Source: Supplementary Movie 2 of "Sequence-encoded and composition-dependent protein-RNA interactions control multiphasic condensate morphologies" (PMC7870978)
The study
The authors use a cell-free mixture of three components to study how proteins and RNA share liquid droplets (condensates): a prion-like polypeptide (PLP, from FUS), an arginine-rich polypeptide (RRP, the RGG3 domain of FUS) and RNA.

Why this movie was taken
Droplets were first made from PLP and RRP, with PLP above the concentration at which it forms droplets by itself. During confocal imaging, a small drop of poly(rU) RNA solution was added to the well, far from the imaged spot. About 1% of the PLP carries Alexa 488 (green) and about 1% of the RRP carries Alexa 594 (red); places with both look yellow. The RNA is not labelled. There are no cells. Single panel; scale bar 10 µm. The printed clock runs from 00:00 to 01:13, probably minutes:seconds (units are not printed). The exact moment when RNA reaches the field is not marked.

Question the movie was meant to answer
What happens, if anything, to the droplets and to the distribution of the two polypeptides after RNA is added?

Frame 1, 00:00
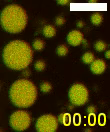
The two FUS-derived polypeptides share a single mixed condensate phase, with PLP and RRP signals overlapping throughout every droplet and little of either in the surrounding solution. PLP, the prion-like part, is rich in tyrosine and sticks weakly to itself; at this concentration it can condense without a partner. RRP, the RGG3 part, is positively charged and is probably recruited because its arginines bind PLP's tyrosines, as known from other work on FUS-family proteins.

The droplets look like liquid: they are round, up to about 8 µm across, as expected when surface tension shapes them, although one frame cannot prove fluidity. Their interiors show no core, shell or cavity. The fine speckle is at the level of pixel noise, and the opposite-sided PLP and RRP fringes suggest a small offset between channels rather than a protein layer at the surface.

The experiment asks whether poly(rU), a negatively charged chain, can compete with PLP for RRP's arginines. If RNA binds RRP more strongly, it could pull RRP out of the shared phase, leaving PLP able to stay condensed on its own, and RRP–RNA might dissolve or form a second phase. For now the droplets show no sign of such sorting, so this frame serves as the well-mixed baseline.

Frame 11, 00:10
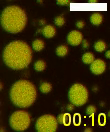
The mixed PLP–RRP phase is holding steady. Through ten seconds on the clock, both polypeptides still overlap across every droplet, with no core, rim or cavity, and neither is building up in the surrounding solution. RRP therefore remains in the PLP-rich phase, with no sign yet that RNA is competing for it. Poly(rU) was added far away, so the simplest guess is that too little has reached these droplets, but unlabelled RNA could already be present below an effective level.

The faint small droplets look clearer while the largest look marginally narrower, which fits a slight focus shift better than condensation or dissolution.

The oval droplet does not round up, and the two touching droplets do not fuse. This tempers the earlier liquid reading without overturning it: the material may be viscous, the oval droplet may be stuck to the glass, or the pair may only overlap at different heights.

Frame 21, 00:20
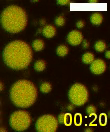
The mixed PLP–RRP phase is still unchanged at 20 seconds. Both polypeptides stay together in every droplet, no core, rim or cavity has formed, and no droplet measurably grows or shrinks, so RRP's partitioning into the PLP-rich phase shows no effect of RNA. Poly(rU) has probably not yet arrived at an effective concentration.

The droplets also barely move. Free droplets 2–3 µm across should wander by a micrometre or more in ten seconds in a watery solution, yet these hold their places, so they are probably settled on and adhering to the glass. That favours surface pinning as the reason the oval droplet keeps its shape, though high viscosity could contribute.

The largest droplets look somewhat richer in RRP relative to PLP than the smaller ones. This contrast is steady and follows position in the field as well as size, so uneven illumination or channel alignment could explain it; it is not evidence of sorting.

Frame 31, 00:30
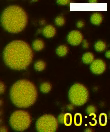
RRP is probably starting to leave the shared phase while PLP stays condensed. In the droplets farthest from the large ones, including the oval droplet and the touching pair, the RRP signal falls relative to PLP, most clearly in the last few seconds, whereas the largest droplets stay well mixed. The likely cause is poly(rU) reaching that side first and binding RRP's arginines, which loosens their hold on PLP.

Position seems to matter more than size: the 5–6 µm oval droplet shifts clearly, while 3 µm droplets beside the largest ones change less. That fits an RNA gradient across the field and argues against uniform bleaching of the RRP dye. Because the contrast is now growing, uneven illumination alone no longer explains it, as I suggested at 00:20.

The affected droplets keep their size and outline, as expected if PLP can hold the phase by itself. No RRP-rich rim, second phase or brighter surrounding solution appears, so released RRP is probably dispersing as dilute RNA complexes.

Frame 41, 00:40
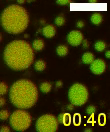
RRP loss continues and is spreading across the field, while PLP stays condensed. By 00:40 the oval droplet keeps about two thirds of its starting RRP signal and the larger member of the touching pair about half, so both are still mixed. Droplets midway to the largest ones have lost roughly a quarter to a third, and the largest only about a tenth. This graded order supports a poly(rU) front arriving from the far side, though larger droplets would also take longer to empty.

Within the oval droplet, RRP fades evenly, with no depleted shell around an RRP-rich core. RRP therefore probably redistributes inside faster than it leaves, so RNA supply or exchange at the surface may set the pace. That suggests a mobile interior, with glass adhesion rather than stiffness holding the oval shape.

PLP is not leaving with RRP: in the oval droplet and the pair, size is unchanged and the PLP signal even rises by a few per cent. PLP may be packing slightly more densely, or its dye may be less quenched once RRP's dye departs. Two of the largest droplets are about 5% wider, and small ones drift into view beside them, probably through flow or settling rather than new condensation. No separate RRP-rich phase is visible.

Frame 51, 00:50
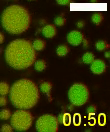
RRP is now leaving even the largest droplets, and some of it is probably beginning to form its own RNA-rich phase outside PLP. The largest droplets fall to about two thirds of their starting RRP signal, while the oval droplet and touching pair keep only about a sixth to a third.

PLP can still hold the larger droplets, but it is no longer fully retained everywhere. The oval droplet keeps its size, whereas the droplets farthest from the large ones begin to shrink and dim in PLP: two of the smallest fall from roughly 3 µm to 2.4–2.5 µm, and the larger member of the pair narrows slightly. Losing RRP probably raises the PLP concentration needed to stay condensed, so some PLP dissolves where depletion started.

By the last few seconds, RRP-rich patches sit on several droplet surfaces, with a distinct speck beside one of the small droplets on the side that lost RRP first. Channel offset probably exaggerates these one-sided rims, but it cannot easily explain separate specks. Poly(rU) probably bridges several RRP chains by charge attraction, letting their complexes condense and adhere to PLP. My earlier guess that released RRP simply disperses now looks incomplete.

The middle large droplet also slides about half a micrometre toward the first-depleted side while the oval and pair stay put. Flow or the RNA gradient could move it.

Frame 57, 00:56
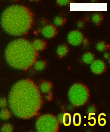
RRP keeps leaving PLP and is gathering outside it, now around the largest droplets too. Their interiors shift further toward PLP, first on the side facing the earlier-emptied droplets. This suggests poly(rU) draws RRP out from that side, so the even mixing I inferred in the oval droplet does not fully hold in larger ones.

Patchy RRP-rich rims strengthen on those same sides as the interiors empty. Channel offset may exaggerate the asymmetry, but new RRP specks appear away from PLP surfaces. Both fit RRP–RNA complexes condensing and wetting PLP rather than mixing with it.

The PLP phase is still liquid: within about a second, one of the largest droplets and its smaller neighbour become a single egg-shaped body, not yet round. The topmost large droplet also widens after a drifting droplet touches it and disappears, probably another fusion. High viscosity therefore poorly explains the persistent oval and unfused pair; pinning or height differences fit better.

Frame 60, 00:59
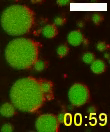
RRP–RNA material now behaves as a separate phase that does not mix with PLP. When the middle large droplet absorbs a small neighbour, between 00:57 and 00:58, their PLP merges, but RRP-rich rim and specks remain outside where the neighbour's outer edge had been. Channel offset cannot explain material left behind this way. The largest interiors keep losing RRP as their patchy rims thicken, so poly(rU) is probably still drawing it out and condensing it at the surface.

PLP flows readily without most of its RRP. The egg-shaped droplet becomes nearly round within about a second, and two small droplets beside it fuse into one round body by 00:58. The oval droplet still does not relax, which strengthens the case for pinning to the glass.

RRP-rich material also lies between the rounded droplet and a small PLP droplet that touches it without merging. It may bridge the two while delaying contact between their PLP surfaces, though a height difference remains possible.

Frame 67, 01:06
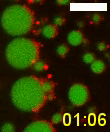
The RRP–RNA phase is now standing on its own, and the largest droplets are approaching a nearly PLP-only state. Their interiors fall from about a third to a sixth of their starting RRP signal, while RRP-rich rims grow into lumpy clusters, still mainly on the side where depletion began.

PLP droplets on that same side are dissolving. Two of the smallest now give only about half their starting PLP signal, and the larger member of the touching pair has narrowed from 3.9 to about 3.3 µm, while a droplet of similar starting size beside the large ones hardly changes. This position dependence fits a rising PLP threshold where RRP was lost first, better than size or focus alone.

Compact RRP-rich bodies, just over 1 µm across and without obvious PLP, appear briefly between droplets, so they are probably carried through by flow. One stays beside a small PLP droplet from 01:05 to 01:06 without spreading or entering, consistent with two phases that adhere but do not mix. Some rim material may therefore be captured from solution.

The larger PLP droplets remain fluid. A small droplet touching the lowest fully visible large one disappears between 01:02 and 01:04, probably by fusion, and the droplet below abruptly shifts and broadens at 01:06, probably merging with one outside the field. Small PLP droplets embedded in RRP-rich clusters stay separate, so this coat probably hinders fusion.

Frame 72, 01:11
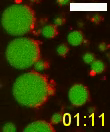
RRP–RNA bodies are now collecting on PLP surfaces, where the two phases stick together without mixing. One drifting body reaches the top of the lowest fully visible large droplet at 01:07 and is no longer compact by 01:09, leaving only a rim there. It probably spread along the interface, although it could have left the focal plane. Others hold as beads on the uppermost large droplet from 01:07 and on the lower member of the touching pair from 01:10, while the bead caught beside a small PLP droplet at 01:05 dims from about 01:09. Capture from solution therefore adds to the coats.

The RRP-rich coat slows PLP fusion rather than blocking it, which refines my 01:06 view. Between 01:07 and 01:08, a small PLP droplet within the lowest large droplet's cluster disappears as the large one shifts toward it and widens, the pattern expected for fusion. The RRP-rich lumps remain outside, closer together.

Large interiors lose only slightly more RRP signal, so sorting there seems to be nearing completion. PLP droplets on the first-depleted side keep shrinking: the bead-bearing member of the pair is down to about 3.1–3.2 µm, roughly half its starting volume.

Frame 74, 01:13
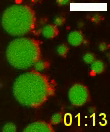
The sorting of RRP from PLP is nearly complete in the large droplets, leaving two phases side by side: PLP droplets largely emptied of RRP, and RRP-rich material that clings to them without mixing. Over these last two seconds the large interiors keep about an eighth of their starting RRP signal and barely change, no droplets fuse, and the lumpy coats stay in place.

The system as a whole has not settled. The PLP droplets that lost RRP first are still fading, and two of the smallest keep only about a third of their starting PLP signal. The coats and beads also account for only about a fifth of the RRP signal lost from PLP in this plane. The rest is probably dilute, above or below the plane, or carried away.

The RRP-rich bead on the touching pair stays compact and attached, which suggests partial wetting: the phases adhere, but the RRP-rich one does not spread freely. This weakens my 01:11 reading that a drifting body spread along a PLP surface. Slow relaxation could also keep lumps uneven, although related arginine-rich peptide–poly(rU) droplets flow as liquids beyond about a tenth of a second [PMC8595643].

Overall, the movie shows one mixed phase becoming two. Poly(rU) outcompeting PLP for RRP's arginines explains this best, but the RNA is unlabelled, so its presence in the RRP-rich phase remains inferred.

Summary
PLP and RRP begin in one mixed liquid phase. PLP can condense by itself; RRP probably joins through arginine–tyrosine contacts, known from full-length FUS [PMC5927716]. Until about 00:20 the droplets stay mixed. By 00:30 RRP is leaving those farthest from the large droplets, probably because poly(rU) reaches that side first and binds RRP's arginines. Half the RRP signal is gone by about 00:41–00:44 in the oval droplet and touching pair, by about 00:49 in small droplets beside the large ones, and by about 00:55 in the large ones, so both position and size set the order. The largest keep about a sixth at 01:06.

PLP persists in the large and oval droplets, but from about 00:50 the droplets that lost RRP first shrink: one 3.9 µm droplet ends near 3.1 µm, half its volume. From about 00:50, RRP gathers outside PLP as specks and patchy rims, which thicken into lumpy coats and bodies just over 1 µm across. Drifting bodies add to the coats. Large PLP droplets stay fluid, fusing and rounding up within a second or two. By 01:13 two adhering, unmixed phases coexist. Competition for a shared partner is a known route to such demixing [PMC11163273].

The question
After RNA addition, the shared droplets demix: PLP stays in droplets while RRP moves out, part of it into separate material that clings to PLP surfaces. The movie answers clearly for the two polypeptides. The 00:00 frame shows the mixed state, 00:30 early, graded RRP loss, 00:50 strong depletion with the first outside patches, and 01:06 and 01:13 the separated phases.

It answers only partly for cause. RNA is unlabelled, its arrival is unmarked, and no buffer-only addition is shown, so dilution or flow could contribute. The spreading order and RRP's re-condensation favour RNA competition. So does the companion movie, where a front strips RRP from droplets, PLP then dissolves, and round RRP-rich droplets form between them. Whether the lumpy RRP-rich material here is liquid remains open. The final state is not equilibrium, because the first-depleted PLP droplets are still fading.

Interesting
1. RRP-rich coats on the large droplets are lopsided, mostly on the side where depletion began. A channel offset of about 0.3 µm points the same way, but the lopsidedness survives aligning the channels. An RNA gradient or flow may set this polarity, rather than equilibrium wetting. Moderate to high confidence in the asymmetry, low in its cause. Test with labelled RNA, three-dimensional imaging and reversed RNA direction.

2. PLP droplets on the first-depleted side shrink and dim after losing RRP, while similar-sized ones near the large droplets hold. Losing RRP probably raises the PLP concentration needed to condense; local dilution or transfer to larger droplets could add to it. Moderate confidence. Test with z-stacks, measurements of dissolved PLP and a buffer-only addition.

3. From about 00:30 the middle large droplet slides about 1.4 µm toward the first-depleted side, and small ones behind it drift the same way, while the oval droplet and the pair stay put. This may bring droplets together and explain why visible fusions cluster after 00:54. Flow is the simplest cause; motion driven by the gradient itself is possible, since salt gradients can move similar condensates [PMC10402192]. Low to moderate confidence. Test with inert tracer beads and controlled fusion with optical tweezers.

